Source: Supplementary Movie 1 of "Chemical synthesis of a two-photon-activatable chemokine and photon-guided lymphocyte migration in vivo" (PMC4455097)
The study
The authors chemically synthesise human CCL5, a chemokine that acts on T cells, with light-removable NDBF groups on two serines (hCCL5). It is designed to stay inactive until light removes the groups, so that active chemokine can be released at a chosen place and time. They use it to study T-cell migration.

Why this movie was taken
It is a test of two-photon uncaging on a single cell in vitro. Mouse CD8+ T cells expressing dsRed (red), activated in culture, are on an ICAM-2-coated dish in medium with 1 µg/ml hCCL5. A 720-nm two-photon laser focus, positioned by hand in front of the cell's leading edge, does the uncaging. Green cross: current laser focus; green dots: its previous positions; red dots: centroid positions of the tracked cell. These marks are overlays, not fluorescence. Single panel; the printed clock (read as h:mm:ss) runs from 0:00:11 to 0:20:00, about 5.4 s per frame. Scale bar 20 µm.

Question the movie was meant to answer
How, if at all, do the cell's shape and movement relate to the position of the laser focus over time?

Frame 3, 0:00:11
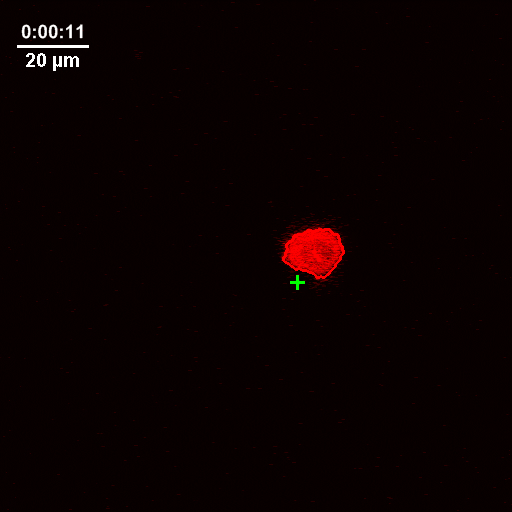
An activated CD8+ T cell sits on ICAM-2, which its integrin LFA-1 can grip, in medium containing caged CCL5 that should be inactive until light frees it. In T cells generally, CCL5 acts mainly through CCR5, a Gi-coupled receptor. Receptors more occupied on one side bias PI3K and Rac signalling there, so branched actin pushes out a leading edge, while RhoA and myosin II contract the opposite end into a rear, or uropod. The two-photon focus should uncage CCL5 in a tiny volume. A protein this small diffuses across a cell length in about a second, so a lasting gradient would need continued release. The experiment asks whether such a local source can orient the cell and, when moved, steer it.

The T cell has no clear front or rear yet, but it is already moving away from the focus. Its body shifts about 2 µm in these first 11 s (roughly 12 µm/min) while the focus stays still, so the gap to the membrane widens from about 2 to 3 µm. This motion probably predates any response to light. DsRed, which fills the cell, reports a compact, slightly angular body about 17 by 14 µm, without a broad lamellipodium or a trailing uropod. Its blunt corner near the focus lies on the trailing side, so it may be an incipient rear or just irregular shape; the sharp rim is probably a tracking outline rather than cell cortex. Released CCL5 would reach this side first.

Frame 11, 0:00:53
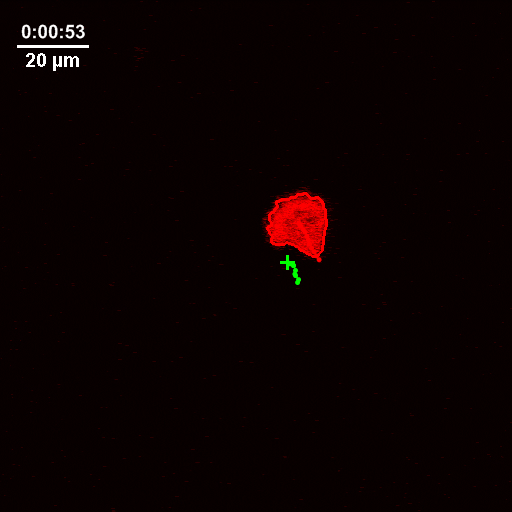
The T cell is polarised and crawling away from the uncaging focus, so it is not yet following the light. Its body moves about 8-9 µm in 42 s (roughly 12 µm/min), a brisk pace within the range known for activated T cells on ICAM. The side away from the focus spreads into a broad, ragged front, probably driven by Rac-dependent branched actin, while the opposite end narrows to a point, probably a rear drawn in by myosin II. That point develops from the blunt corner seen at the start, which supports reading the corner as an incipient rear.

The operator moves the focus after the cell, but it remains about 5 µm off the rear flank. Existing polarity may be outweighing any side-on CCL5 signal, or too little CCL5 has been freed. A lobe on the flank nearer the focus becomes more distinct late in the interval. It could be the start of a turn or ordinary front fluctuation; the direction of travel has not clearly changed.

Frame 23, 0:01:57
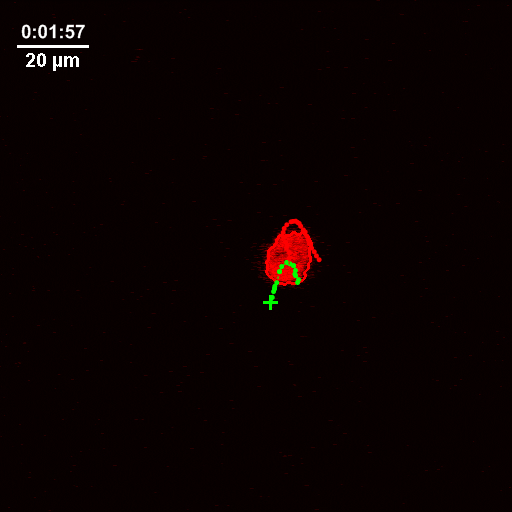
The T cell has reversed its polarity and now crawls toward the uncaging focus. Until about 1:15 its advance stalls while lobes push out in several directions and the focus stays almost still, about 5 µm from its flank. That flank, where I had noted a lobe, then bulges toward the focus and becomes the new front. The former rear persists as a knob at the side before being absorbed, and the old front collapses and narrows into a rear by 1:57 (the loop behind it is the centroid track, not a tail). The body moves back roughly 9-10 µm, over the earlier focus positions, at about its previous speed, so direction changed more than motility.

CCL5 accumulating on that side probably recruited Rac-driven actin there, with myosin contractility shifting to the opposite end. The bulge begins before the focus is moved well ahead, which favours attraction, but a single spontaneous turn with the operator leading the new front could look the same.

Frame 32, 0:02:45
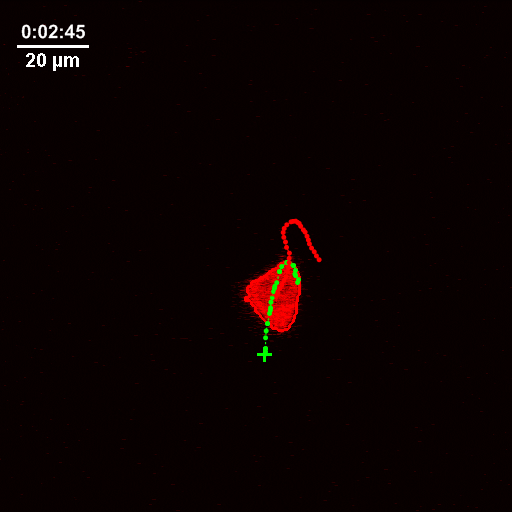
The T cell keeps its new polarity and crawls toward the uncaging focus, so the reversal has lasted as directed migration rather than a brief wobble. Its body advances about 10-11 µm in 48 s (roughly 13 µm/min), close to its earlier pace, which again points to steering more than a change in speed. The cell lengthens from about 15 to 20 µm as its front extends and its trailing end tapers to a point by 2:45, as expected if actin pushes ahead while myosin II draws in the rear.

From about 2:29 a second lobe grows from one flank, roughly across the direction of travel, making the cell triangular. The focus lies nearer the line of the original front, so this lobe is probably a competing Rac-driven protrusion rather than precise aiming at CCL5. The focus has pulled ahead to about 8 µm from the membrane, which may weaken the bias. Because the operator keeps it ahead of the advancing cell along a nearly straight path, persistence alone could still explain the alignment.

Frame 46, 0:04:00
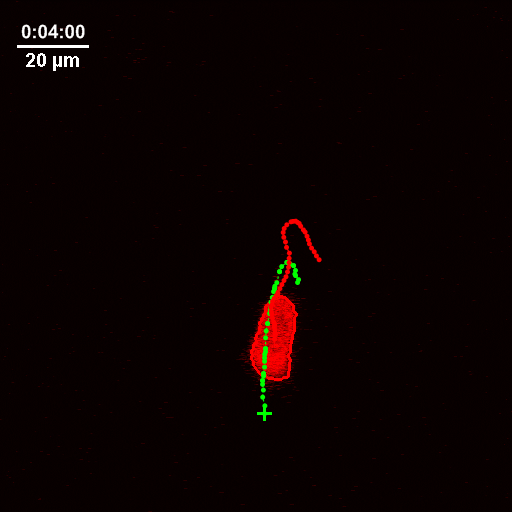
The T cell resolves its two competing protrusions into one front and keeps crawling toward the uncaging focus. The side lobe shortens and merges into the body by about 3:23, leaving an oval cell aligned roughly with the line to the focus. This fits a winner-takes-all competition in which the front nearer the CCL5 source keeps Rac-driven actin while the flank loses it, although T cells also drop side lobes spontaneously.

After 3:23 the front advances about 12 µm/min but the rear only about half as fast, so the cell stretches from about 20 to 23-24 µm and narrows. The former pointed rear is now broad and rounded, so rear contraction or release of LFA-1 adhesions probably lags behind protrusion. Overall the body moves about 12 µm at roughly 10 µm/min, slightly slower than before; CCL5 is not visibly speeding it up.

The focus leads by about 10 µm along a nearly straight path, so attraction and persistence remain hard to separate; a sideways move of the focus would test them.

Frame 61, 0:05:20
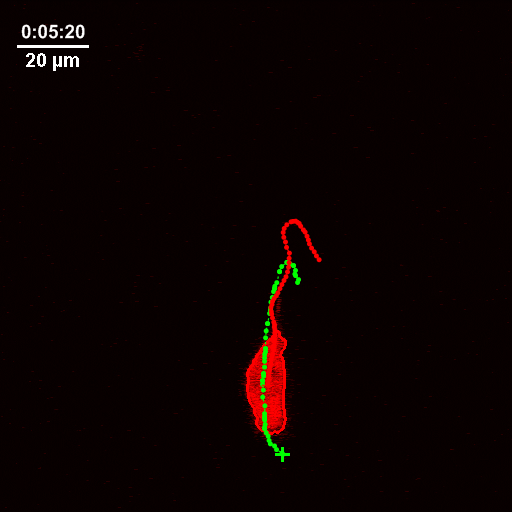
The T cell keeps crawling toward the uncaging focus, and its lagging rear finally catches up. Until about 4:53 the front advances at roughly 11 µm/min while the rear manages only 4-5, stretching the cell from about 23-24 to 29 µm. The rear then narrows and moves up at about the pace of the front, so length stops increasing. This supports my earlier idea of delayed rear release: myosin II contraction probably overcame LFA-1 attachment to ICAM-2. A faint dsRed streak left behind the tail could be a thin tether, or part of the uropod lifted out of focus.

The flank bulge shifts from near the front to mid-cell as a narrower front grows past it, so Rac-driven protrusion now seems concentrated at the tip.

From about 4:53 the operator shifts the focus roughly 5 µm sideways, a first small steering test. The front closes to about 6 µm from it but has not clearly turned, so persistence still explains the path as well as CCL5 attraction does.

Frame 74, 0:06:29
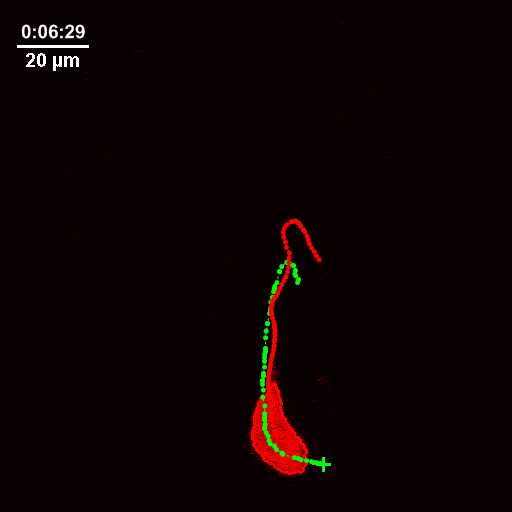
The T cell turns its front toward the displaced uncaging focus, the clearest sign so far that the light source steers it. Between 5:20 and 5:52 the operator moves the focus mainly sideways, roughly 8 µm, while the cell still advances nearly straight and its mid-cell bulge flattens. Only then does the front broaden, and by 6:08 it extends preferentially on the focus-facing side. By 6:29 it points about 45° off its old path and lies about 5 µm from the focus.

The body bends because its rear still follows the old axis. This fits CCL5 shifting Rac-driven actin within the existing front, with a delay of tens of seconds, rather than building a new front as in the earlier reversal. The rear covers about 14 µm at 12-13 µm/min, slightly outpacing the front, and the cell shortens to about 26 µm, consistent with continuing myosin-driven retraction.

Because the focus moved before the turn, simple persistence now explains less. A spontaneous turn or a response to the laser itself remains possible.

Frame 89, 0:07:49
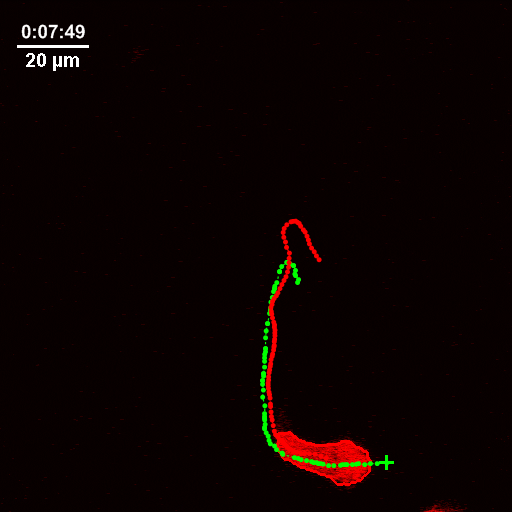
The T cell completes a turn of nearly 90° and now crawls along the uncaging focus's new path, which strengthens the case for steering. Its front advances at about 10 µm/min until 7:07, then at roughly 17, once a broad lobe, about 12 µm wide, pushes straight toward the focus. The focus stays only 4-5 µm ahead, so the front probably remains where freed CCL5 is highest, sustaining Rac-driven actin there.

The rear follows the old axis before swinging into line, so the cell turns by redirecting its existing front and keeping the same rear. A small knob at the tail at 7:07-7:23 is gone by 7:39, consistent with myosin-driven retraction of the last attachments. The body shortens to about 23 µm, then stretches to 27 as the front outruns the rear.

The faster front could reflect reorganisation finishing rather than chemokinesis. A second dsRed object, perhaps another T cell, appears at the field edge; nothing yet shows it responding.

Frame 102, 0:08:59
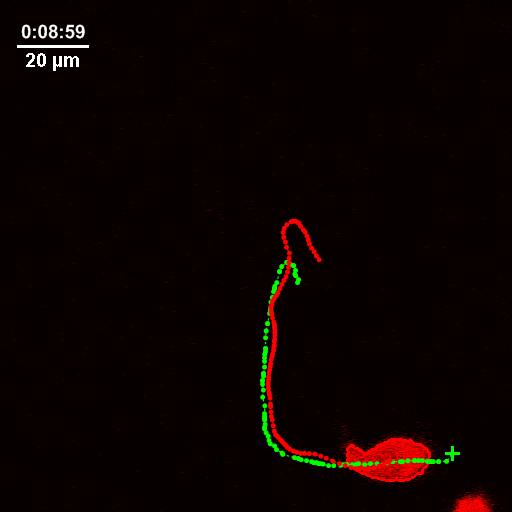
The T cell finishes bringing its rear into line with the new direction and keeps crawling with the uncaging focus ahead of it. Its front advances about 17 µm in 70 s (roughly 14 µm/min), so the faster pace noted before largely persists. Until 8:21 the rear moves at about 20 µm/min, shortening the cell from 27 to 24 µm; then both ends advance at similar speeds, as if actin-driven protrusion and myosin-driven retraction are matched.

The tail narrows into a distinct, off-axis knob, probably the uropod, which shortens and swings toward the body's axis. The faint dsRed haze beside it again suggests raised or tethered membrane.

The main body first bulges slightly to one side of the focus's path, then recentres by 8:59. CCL5 sensing could produce this correction, but so could ordinary front wandering. The focus's final sideways shift, about 2 µm, is too recent to judge. The second dsRed object, probably another T cell, enters further, still too partially visible to call attracted.

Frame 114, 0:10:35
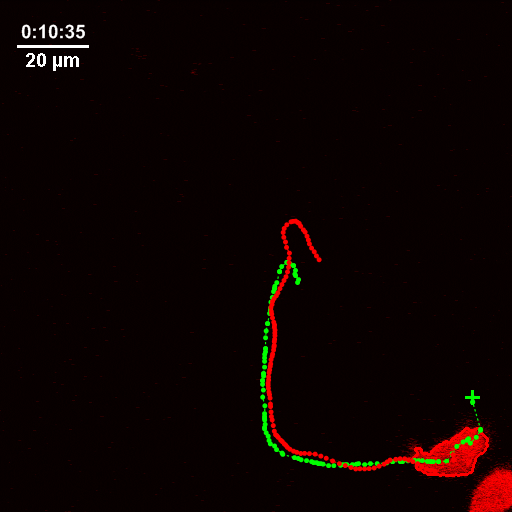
The T cell first veers away from the uncaging focus and, after a break in the recording, has swung its front back toward it. The operator moves the focus obliquely to one side. At 9:09 the front bulges slightly that way, but from 9:31 to 9:52 it slants toward the second dsRed cell, which also pushes a lobe toward it. The two close from about 9 µm apart to within about 1 µm, so contact is possible, while the focus lies about 6-9 µm off the other flank. Any CCL5 bias is therefore outweighed here, perhaps by adhesion, contact or secreted cues between the cells, or by ordinary front wandering.

No frames cover 9:52 to 10:29, so the reversal itself is not seen. At 10:29 a new front already reaches over the focus's earlier positions while one corner still lies against the neighbour; by 10:35 the cells have separated by about 4 µm. Rac-driven actin has probably shifted across the front while the knobbed uropod stays at the rear. The rear covers only about 4 µm from 9:52 to 10:40, against 15 µm/min before, as if forward travel paused during reorientation.

This fits delayed steering, but repulsion after contact could also explain it. The focus also jumped about 9 µm aside during the unrecorded 37 s, so whether that jump came before the turn is unknown. The second cell moves further in, without clearly aiming at the focus.

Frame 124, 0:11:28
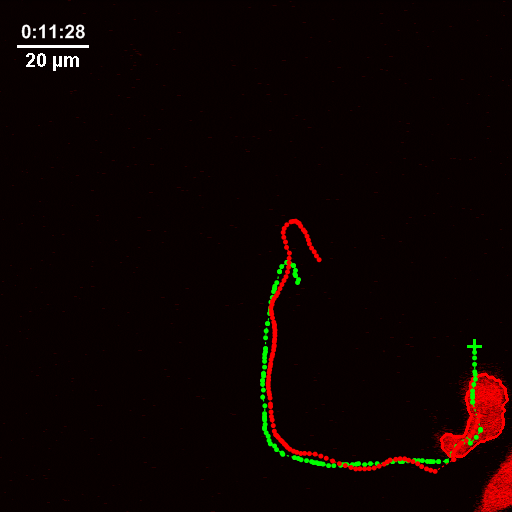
The T cell turns its front nearly 90° from its earlier path and crawls after the uncaging focus, strengthening the case for steering. By 10:51 the corner near its neighbour has rounded off into a single oblique front. Only by 11:12 does the front clearly swing in line with the focus, at least 43 s and at most about 80 s after the focus jumped aside at an unrecorded moment between 9:52 and 10:29. It then advances at about 19 µm/min, against 14-15 before, while the focus leads by 7-9 µm. The delay is similar to the previous turn's and fits CCL5 redirecting Rac-driven actin within an existing front.

The rear barely moves until about 10:51, then follows at roughly 14 µm/min along the old axis. The body therefore bends, with the knobbed uropod joined by a narrow waist, probably shaped by myosin II contraction.

Repulsion from the neighbour could have begun the turn, but explains the continued match to the focus's path less well. All three major turns have the same rotational sense, so a turn the other way would better exclude an intrinsic bias.

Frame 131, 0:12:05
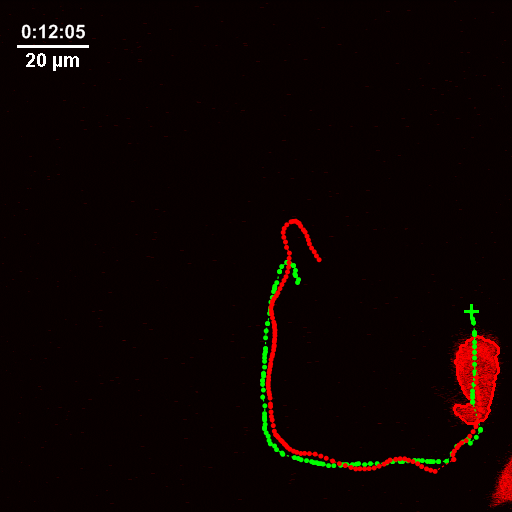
The T cell finishes its turn by pulling its rear in behind the new front, and it crawls along the uncaging focus's path. Front and rear advance at roughly 17 and 15 µm/min, so actin-driven protrusion and rear retraction are nearly matched and the cell stays about 25 µm long. The broad front, initially about 3 µm to one side of the focus's line, comes within 1 µm of it by about 11:49, then slips back to about 2 µm by 12:05, with the focus about 7 µm ahead. CCL5 sensing could have made the first correction, but its partial loss within 20 s fits ordinary front wandering as well.

The bent body straightens, but the uropod does not line up. Its knob is carried forward as a side hook, separated from the body by a cleft, so it is probably dragged passively while myosin II contracts the rear.

The second cell recedes toward the field edge, over 35 µm from the focus, so it shows no sign of attraction. With the focus moving almost straight, this interval shows sustained following, not a new steering test.

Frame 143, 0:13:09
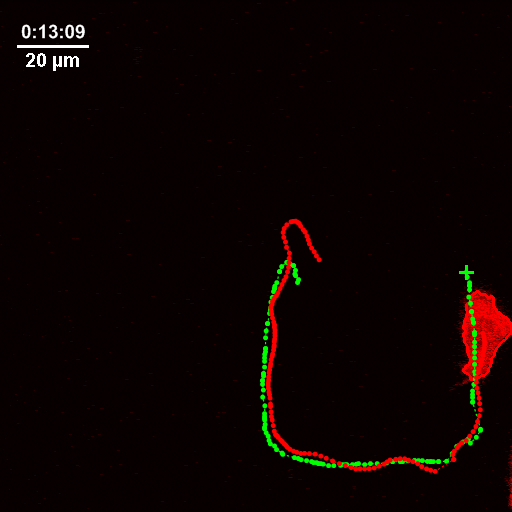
The T cell keeps following the uncaging focus but splits its protrusion, pushing its flank out sideways, away from the light, in two pulses. Until 12:37 front and rear advance at about 15 µm/min, although a first pointed lobe already reaches the field edge by about 12:32. It blunts by 12:48, and a second pointed lobe grows nearer the front by 13:09, when a notch separates it from a narrower front that still extends forward. From 12:37 both ends of the cell slow to roughly 9 µm/min, probably because Rac-driven actin is shared between two sites.

The front slips further from the focus's line, to about 6 µm around 12:40 and 4 µm by 13:09, on the side away from the focus's slight sideways movement. CCL5 seems to bias travel without suppressing protrusion elsewhere. The operator also slows the focus, so slowing alone says little.

The hooked uropod shrinks into the tail after 12:48, consistent with myosin II-driven retraction. A faint dsRed streak behind it suggests a thin membrane tether. The second cell has almost left the field.

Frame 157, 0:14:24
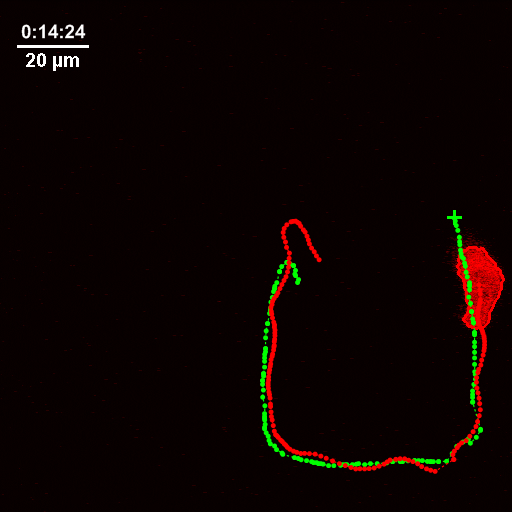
The T cell drops its sideways lobe and resumes crawling along the uncaging focus's path with a single broad front. The lobe withdraws from the field edge by at least 3-4 µm and merges into the flank by 13:36, while the front's focus-facing corner widens by about 2 µm. Rac-driven actin has probably shifted back toward the CCL5 side, as in the earlier lobe competition, though side lobes also collapse spontaneously.

The front then quickens from about 8 to 11 µm/min, consistent with my guess that sharing protrusion between two sites slowed it. The rear accelerates late, to roughly 15 µm/min, shortening the cell slightly to 23 µm. The faint trailing streak becomes hard to see, so myosin II has probably drawn in the last attachments.

The focus drifts about 3 µm sideways and leads by 9 µm; the cell's path bends only slightly that way, with its front still off-centre. This gentle drift repeats the rotational sense of earlier turns, so intrinsic turning bias remains untested.

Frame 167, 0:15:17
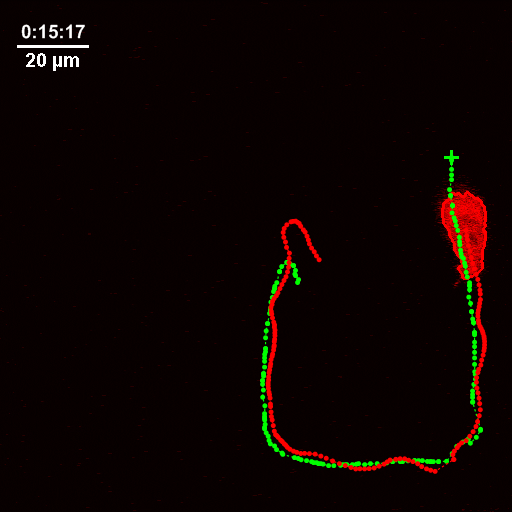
The T cell quickens and brings its front across the uncaging focus's line, though still not centred on it. The front advances about 15 µm in 53 s (roughly 17 µm/min, against 11 before), fastest until about 15:01. Over the same period its focus-facing edge shifts about 4 µm sideways, while the far flank's bulge flattens, leaving a wedge with a front about 12 µm wide. Rac-driven actin is probably now concentrated at this end, biased by CCL5. The offset from the focus falls from about 5 to 3-4 µm, a delayed answer to its earlier sideways drift, although losing the bulge alone could also straighten the path.

The rear keeps a steady 15 µm/min, so protrusion and myosin II-driven retraction stay nearly matched and the cell lengthens only to 24 µm. A small knob appears beside the tail around 14:51 and shrinks to a faint streak by 15:17, probably a late-releasing adhesion or remnant of the uropod.

The focus also moves faster, leading by 9-10 µm, so the operator may be matching the cell's speed rather than setting it.

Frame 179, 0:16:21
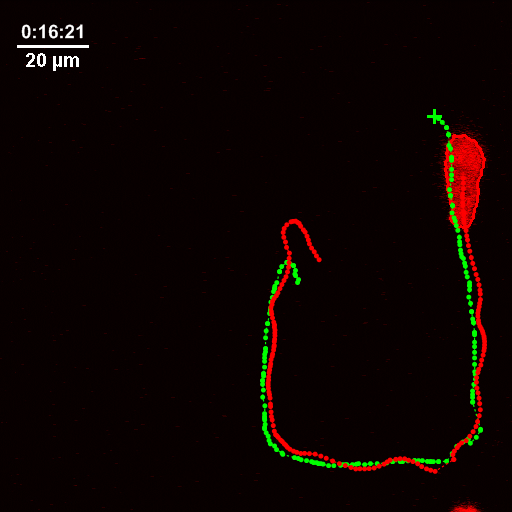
The T cell keeps crawling along its existing axis and has not yet turned toward the uncaging focus, which has begun to move aside. Front and rear advance at about 15 and 13 µm/min, close to the recent pace, and the cell stretches slightly to 26-27 µm, mostly by 15:39 while its rear briefly lags. The small side lobe of the tail smooths away by 16:21, consistent with myosin II-driven retraction.

Around 15:28-15:49 the front's focus-facing corner leads, probably where CCL5 favours Rac-driven actin. From 15:49 the focus slows its forward motion and moves sideways, yet the front straightens and by 16:21 is slightly fuller on the far side. Its pace hardly drops, so speed is not simply set by the focus. Earlier turns also lagged by tens of seconds, so this may be the same delay or persistence.

The move again demands the same rotational sense, leaving intrinsic turning bias untested. Another dsRed object, probably a T cell, enters far behind, without evident attraction.

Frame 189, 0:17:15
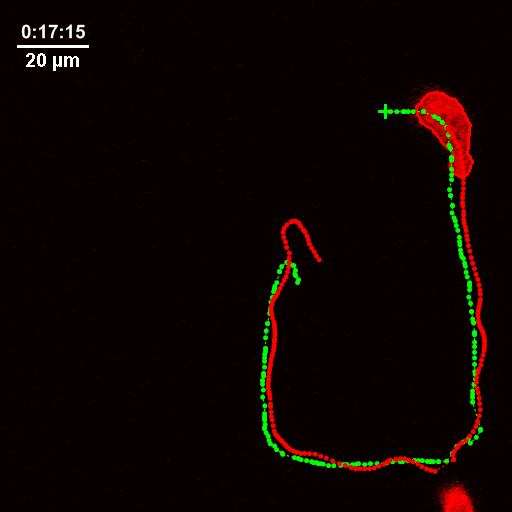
The T cell turns its front toward the displaced uncaging focus, resolving the uncertainty at 16:21 in favour of a delayed response rather than simple persistence. The operator carries the focus almost purely sideways, about 14 µm, yet until about 16:37 the cell crawls straight with a symmetric front. By 16:48 the focus-facing corner juts out; by 16:59 the whole front leans that way, and by 17:15 it points well over 45° off the old axis, with the focus about 9 µm ahead. Roughly a minute passes between the first sideways move and a clear turn, as expected if CCL5 must rebias Rac-driven actin within an established front.

The rear continues along the old axis at about 16 µm/min, so the body bends, concave toward the focus, and a small knob forms at the tail, probably the uropod.

The sense of rotation is again unchanged. However, long straight runs between turns that follow focus shifts make a constant intrinsic bias less likely.

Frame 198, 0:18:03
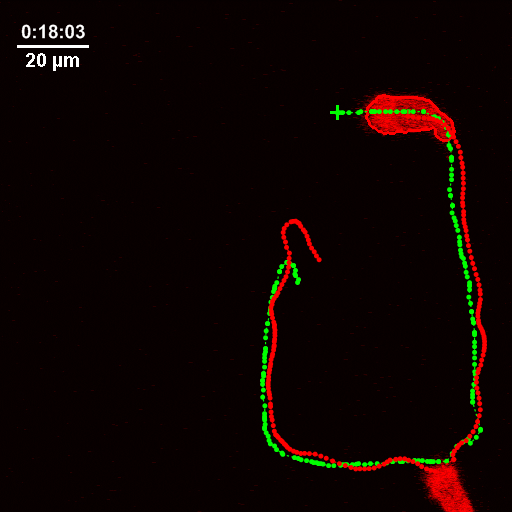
The T cell completes its turn of nearly 90° and lines up behind the uncaging focus. Its front advances about 14 µm in 48 s (roughly 17 µm/min). Until about 17:36 the front broadens, with small irregular bulges on the inner side of the bend, probably Rac-driven protrusions on the side that CCL5 reaches first. By 17:47 the main body points along the new path, and by 18:03 the blunt front is centred within about 1 µm of the focus's line, with the focus 8 µm ahead.

The rear moves at about 14-15 µm/min, first along the old axis and then around the bend. It narrows into a knob set off by a cleft and still angled backward, so the uropod again realigns last, as expected if myosin II contraction draws it in after the front has turned.

The other object, now clearly an elongated cell, advances toward the old track, but about 100 µm from the focus this is probably independent migration.

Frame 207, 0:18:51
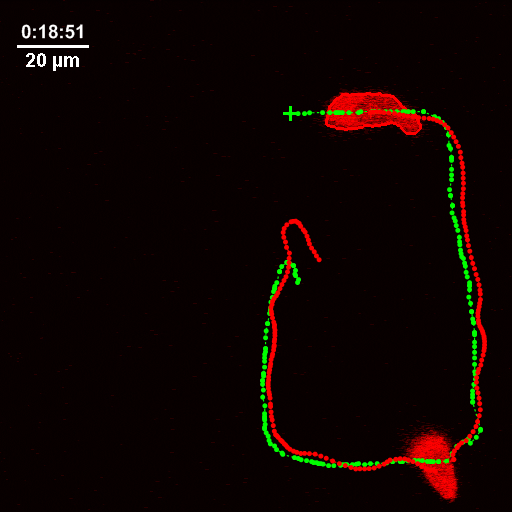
The T cell now crawls almost straight behind the uncaging focus, so its turn has become stable migration along the new path. The front advances about 11 µm (roughly 14 µm/min). Until about 18:29 it tapers along the focus's line, then broadens again to about 10 µm, still nearly centred on it. The outer-flank bulge stays almost fixed relative to the dish as the front grows past it, then flattens by 18:51. This suggests Rac-driven protrusion is concentrated at the CCL5-facing tip rather than along the flank.

The rear moves more slowly, at roughly 11 µm/min, so the cell lengthens to about 27 µm. Its knob remains tilted off-axis, probably a uropod being dragged while myosin II retraction lags. The focus draws ahead to nearly 10 µm, but the straight path cannot separate attraction from persistence.

The other cell enters fully and crosses the old track without turning along it, giving no evidence that CCL5 freed there minutes earlier still guides cells.

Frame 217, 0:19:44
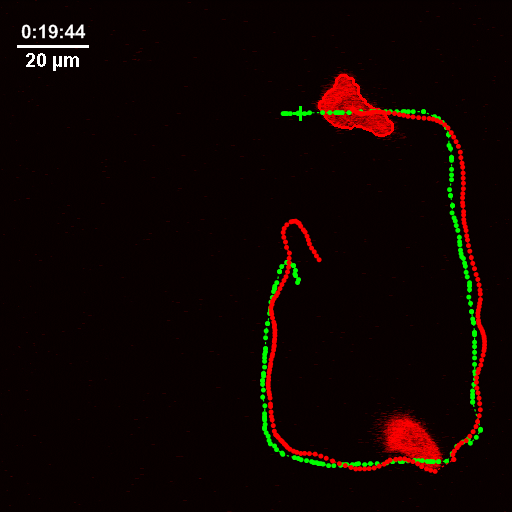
The T cell stops advancing toward the uncaging focus and puts out a competing protrusion sideways, away from it. Its front gains about 2.5 µm by 19:07, then stalls roughly 9 µm short of the nearly stationary focus. From about 19:17 a lobe grows about 5 µm from the far flank, at roughly 11 µm/min, so Rac-driven actin has probably shifted there rather than shut down. The rear keeps coming at about 9 µm/min, shortening the cell from 27 to 21 µm and leaving it triangular, with the knobbed uropod still off-axis.

The lobe points in the opposite rotational sense to earlier turns, which argues against a fixed turning bias but also shows that the CCL5 source does not fully control the front. Spontaneous protrusion, a shallow gradient at this distance or receptor desensitisation could explain it. Only after the lobe forms does the operator bring the focus back, to about 5 µm away, too recently to judge a response.

The other cell migrates obliquely off the old track, without following it.

